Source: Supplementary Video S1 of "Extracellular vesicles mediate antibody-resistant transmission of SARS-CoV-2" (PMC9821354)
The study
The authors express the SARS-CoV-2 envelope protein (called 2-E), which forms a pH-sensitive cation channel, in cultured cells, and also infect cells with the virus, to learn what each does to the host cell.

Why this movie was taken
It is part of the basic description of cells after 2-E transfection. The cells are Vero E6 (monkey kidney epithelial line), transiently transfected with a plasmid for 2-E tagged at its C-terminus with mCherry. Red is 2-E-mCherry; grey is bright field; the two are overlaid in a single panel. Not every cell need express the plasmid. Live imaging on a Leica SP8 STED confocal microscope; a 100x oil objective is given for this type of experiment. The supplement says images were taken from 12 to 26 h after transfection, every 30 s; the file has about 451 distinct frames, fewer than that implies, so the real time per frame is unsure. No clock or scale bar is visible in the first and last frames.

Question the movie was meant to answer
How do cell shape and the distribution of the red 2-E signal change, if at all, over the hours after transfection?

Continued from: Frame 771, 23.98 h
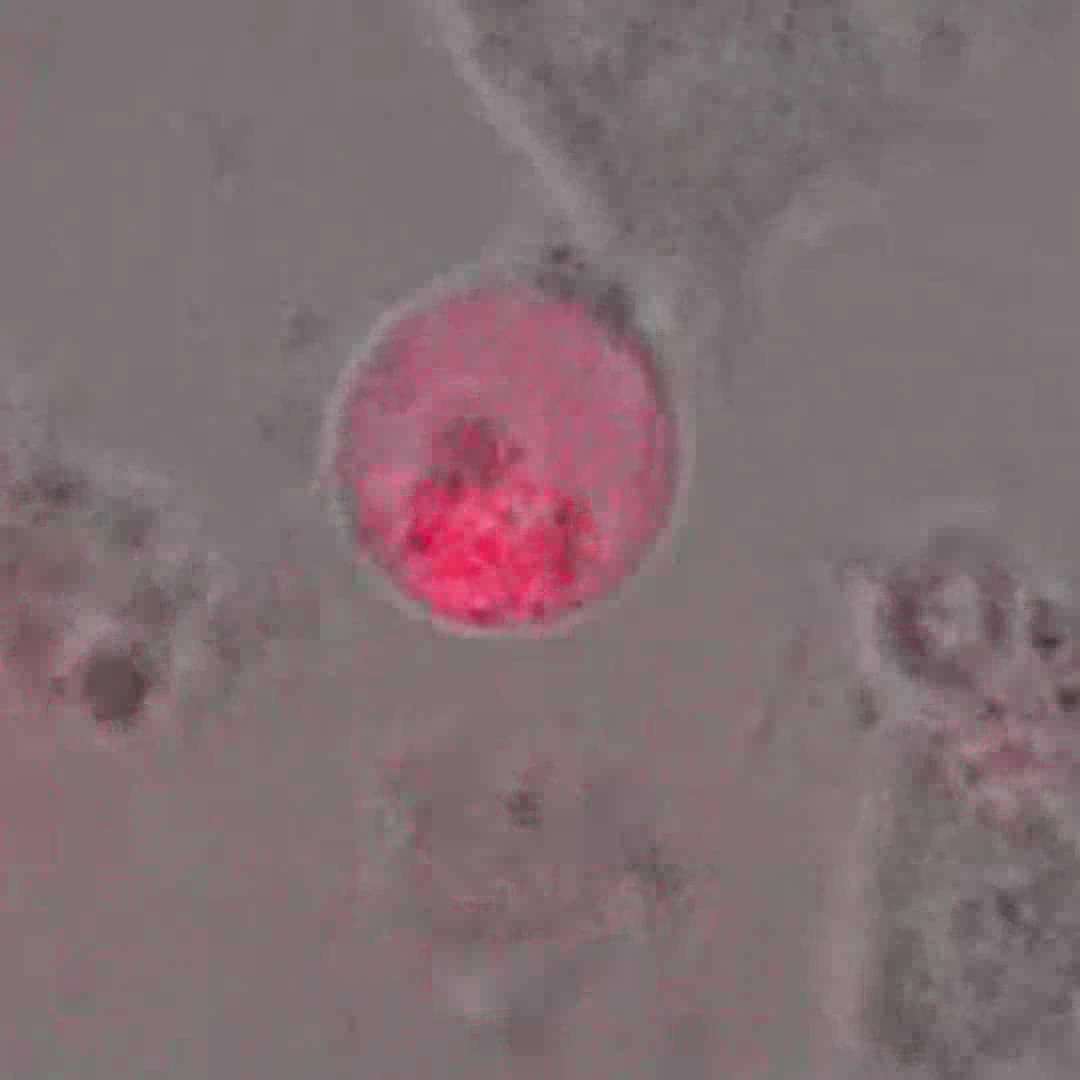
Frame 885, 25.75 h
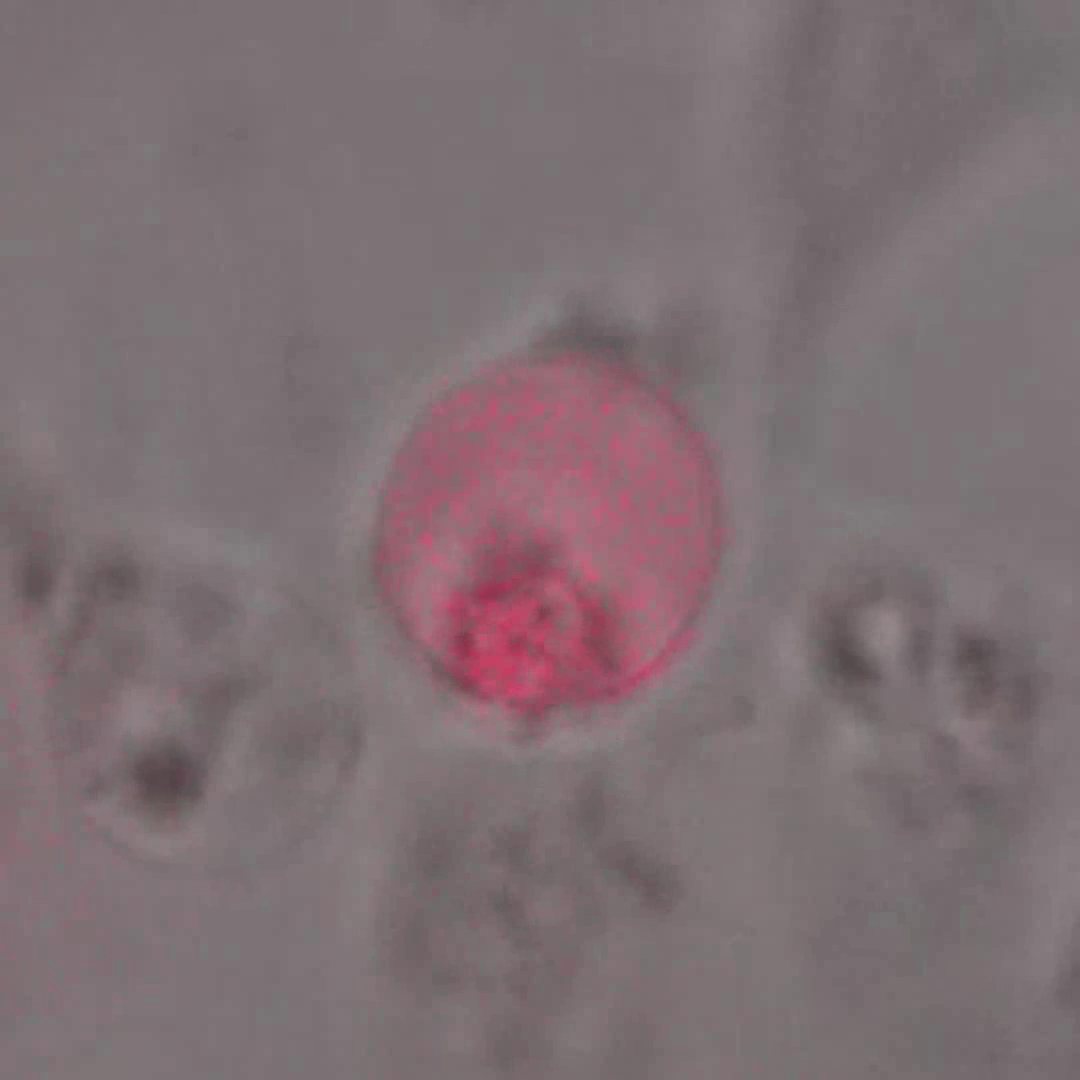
The unlabelled upper cell breaks its last visible link to the rounded cell. At 24.27 h a granular tether, probably adhesion remnants or membrane, stretches between them, and the upper cell also draws out a long thin tail past the rounded cell. As it moves off, the tether thins to a fine thread by about 24.5 h that is lost to view between 24.7 and 24.9 h; the rest gathers on the rounded cell as a ruffled cap. This supports a real contact, with the upper cell still crawling and pulling. The rounded cell's later shift resembles that of the flat cell beside it, so much of that shift may be drift.

The rounded cell stays unlysed with evenly labelled outer cytoplasm, but its outline widens by nearly a tenth, mostly between 24.9 and 25.4 h. Continued water entry is plausible; focus rises in the same minutes and could contribute. From 24.27 to 24.86 h, 2-E-mCherry forms stable rings around small lumens, favouring long-lived, dilated endomembrane compartments. Their loss follows rising focus, which also dims the flat cells. From about 25.3 h a thin 2-E strip lines the cell edge beside the dense mass, perhaps ER pressed against the cortex or protein at the surface.

A large, thin-walled outline is visible over the left expresser by 25.46 h. It could be a membrane bleb or a floating vesicle, so that cell's health is now uncertain.

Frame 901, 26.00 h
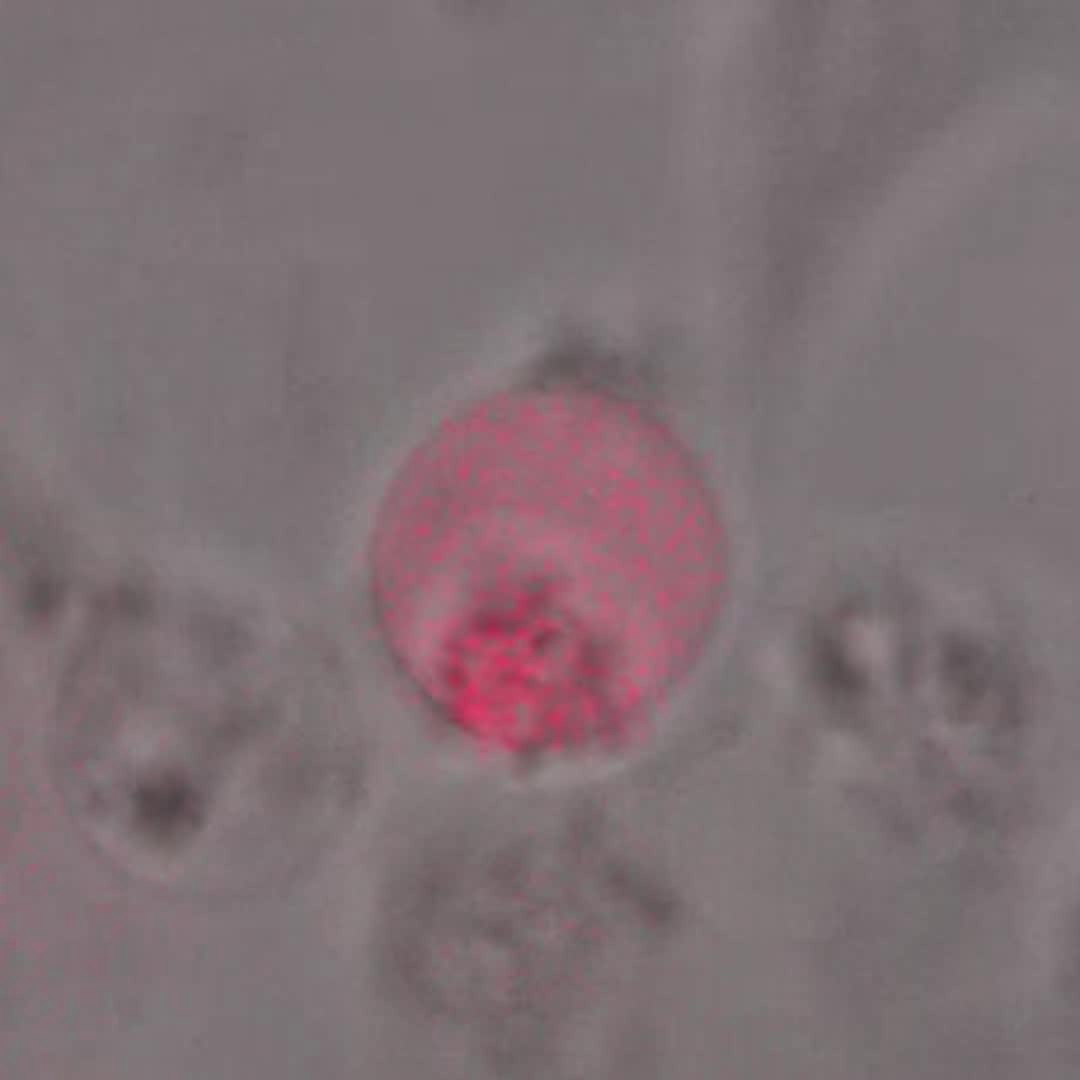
The rounded cell ends the movie whole but not recovered, neither respreading nor breaking up. Its width holds within measurement error, and its small shift is largely shared by the flat cells, so mostly drift. The dense 2-E-mCherry mass stays packed at one side, still pitted by small dark spaces, while the rest of the profile is faintly and evenly filled, perhaps by dispersed ER or cleaved mCherry. A labelled strip along the nearby edge fades by 25.88 h; as puncta sharpen in the cell below, a focal shift is likely.

The thin-walled outline over the left expresser moves with that cell's dark body, favouring an attached bleb or swollen margin over a floating vesicle. The unlabelled cells' curved margins shift against the drift, so they remain motile.

Overall, 2-E stayed mainly on internal membranes, and one strong expresser clearly rounded and blebbed while others stayed flat. Without an mCherry-only control, the movie cannot assign that injury to 2-E.

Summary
Vero E6 cells make 2-E-mCherry in unequal amounts and hold it mainly on internal membranes, probably ER plus denser perinuclear pools. In other work C-terminal fusions of E stay in the ER (PMC10990277), so these pools need not be Golgi or endolysosomes. As a pH-sensitive cation channel, 2-E could disturb ions and volume in such compartments, but the movie measures neither.

At 12 h the expressing cells are spread in a nearly continuous sheet, and until about 16 h they mostly shift slowly. A weakly labelled cell contracts abruptly near 16.3 h; its nucleus then narrows to about two-thirds of its former width by 18 h and stays small. One strong expresser loses adhesion from about 17.0 h, throws out and retracts blebs from about 17.2 h, and is a sphere with persistent blebs by 18.0 h. Its largest bleb separates near 19.1 h and is lost from view by 20.0 h. The cell never respreads or bursts.

The sphere's outline widens by about a tenth from 18.84 to 21.5 h and by roughly 30% by 26 h. Slow swelling is therefore likely, although flattening and focus could contribute. Meanwhile, an unlabelled neighbour crawls away and other expressers stay attached.

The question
The movie answers this partly. Shape clearly changes in one strong expresser: spread at 12.00 and 15.83 h, spherical with blebs at 18.84 h, and wider at 26.00 h. The brightest cell at 12 h does not round up, while a weak expresser collapses, so the response does not simply follow 2-E level.

2-E remains largely internal. A thin labelled strip at the rounded cell's edge, seen around 25.3-25.75 h, is too brief and local to show a move to the plasma membrane. In the rounded cell 2-E nearly fills the profile at 18.84 h, surrounds small lumens at 21.52 h, and forms an off-centre mass within a faint, even signal at 26.00 h. Repeated focus changes make the redistribution less certain than the rounding. Expression of 2-E alone killed several cell types in other work (PMC8190750), but without an mCherry-only control this movie cannot assign the injury to 2-E.

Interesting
First, the rounded cell enlarges for hours yet retains labelled contents. This could mean failing volume control without gross rupture. I am fairly confident of the widening, less of volume gain. Z-stacks with a membrane-impermeant dye, caspase and gasdermin reporters, and a channel-dead 2-E would test it.

Second, 2-E rings small lumens at 21.52 h, and stable rings persist from 24.27 to 24.86 h. Ion-driven dilation of endomembranes is possible; I am moderately confident that 2-E lies on their membranes, but not of dilation by 2-E. Golgi, ER and lysosome markers with a luminal pH sensor, comparing wild-type and channel-dead 2-E carrying an internal tag, would identify them and test the mechanism.

Third, a labelled bleb separates visibly near 19.1 h, so dying cells may export 2-E membrane. Rounded 2-E-mCherry cells in two companion movies also carry large labelled blebs, one on a fine thread, so blebbing recurs but a thin tether or free mCherry cannot be excluded here. I am moderately confident of release. Plasma-membrane and ER markers, followed by vesicle collection and blotting for intact 2-E-mCherry, would test this.

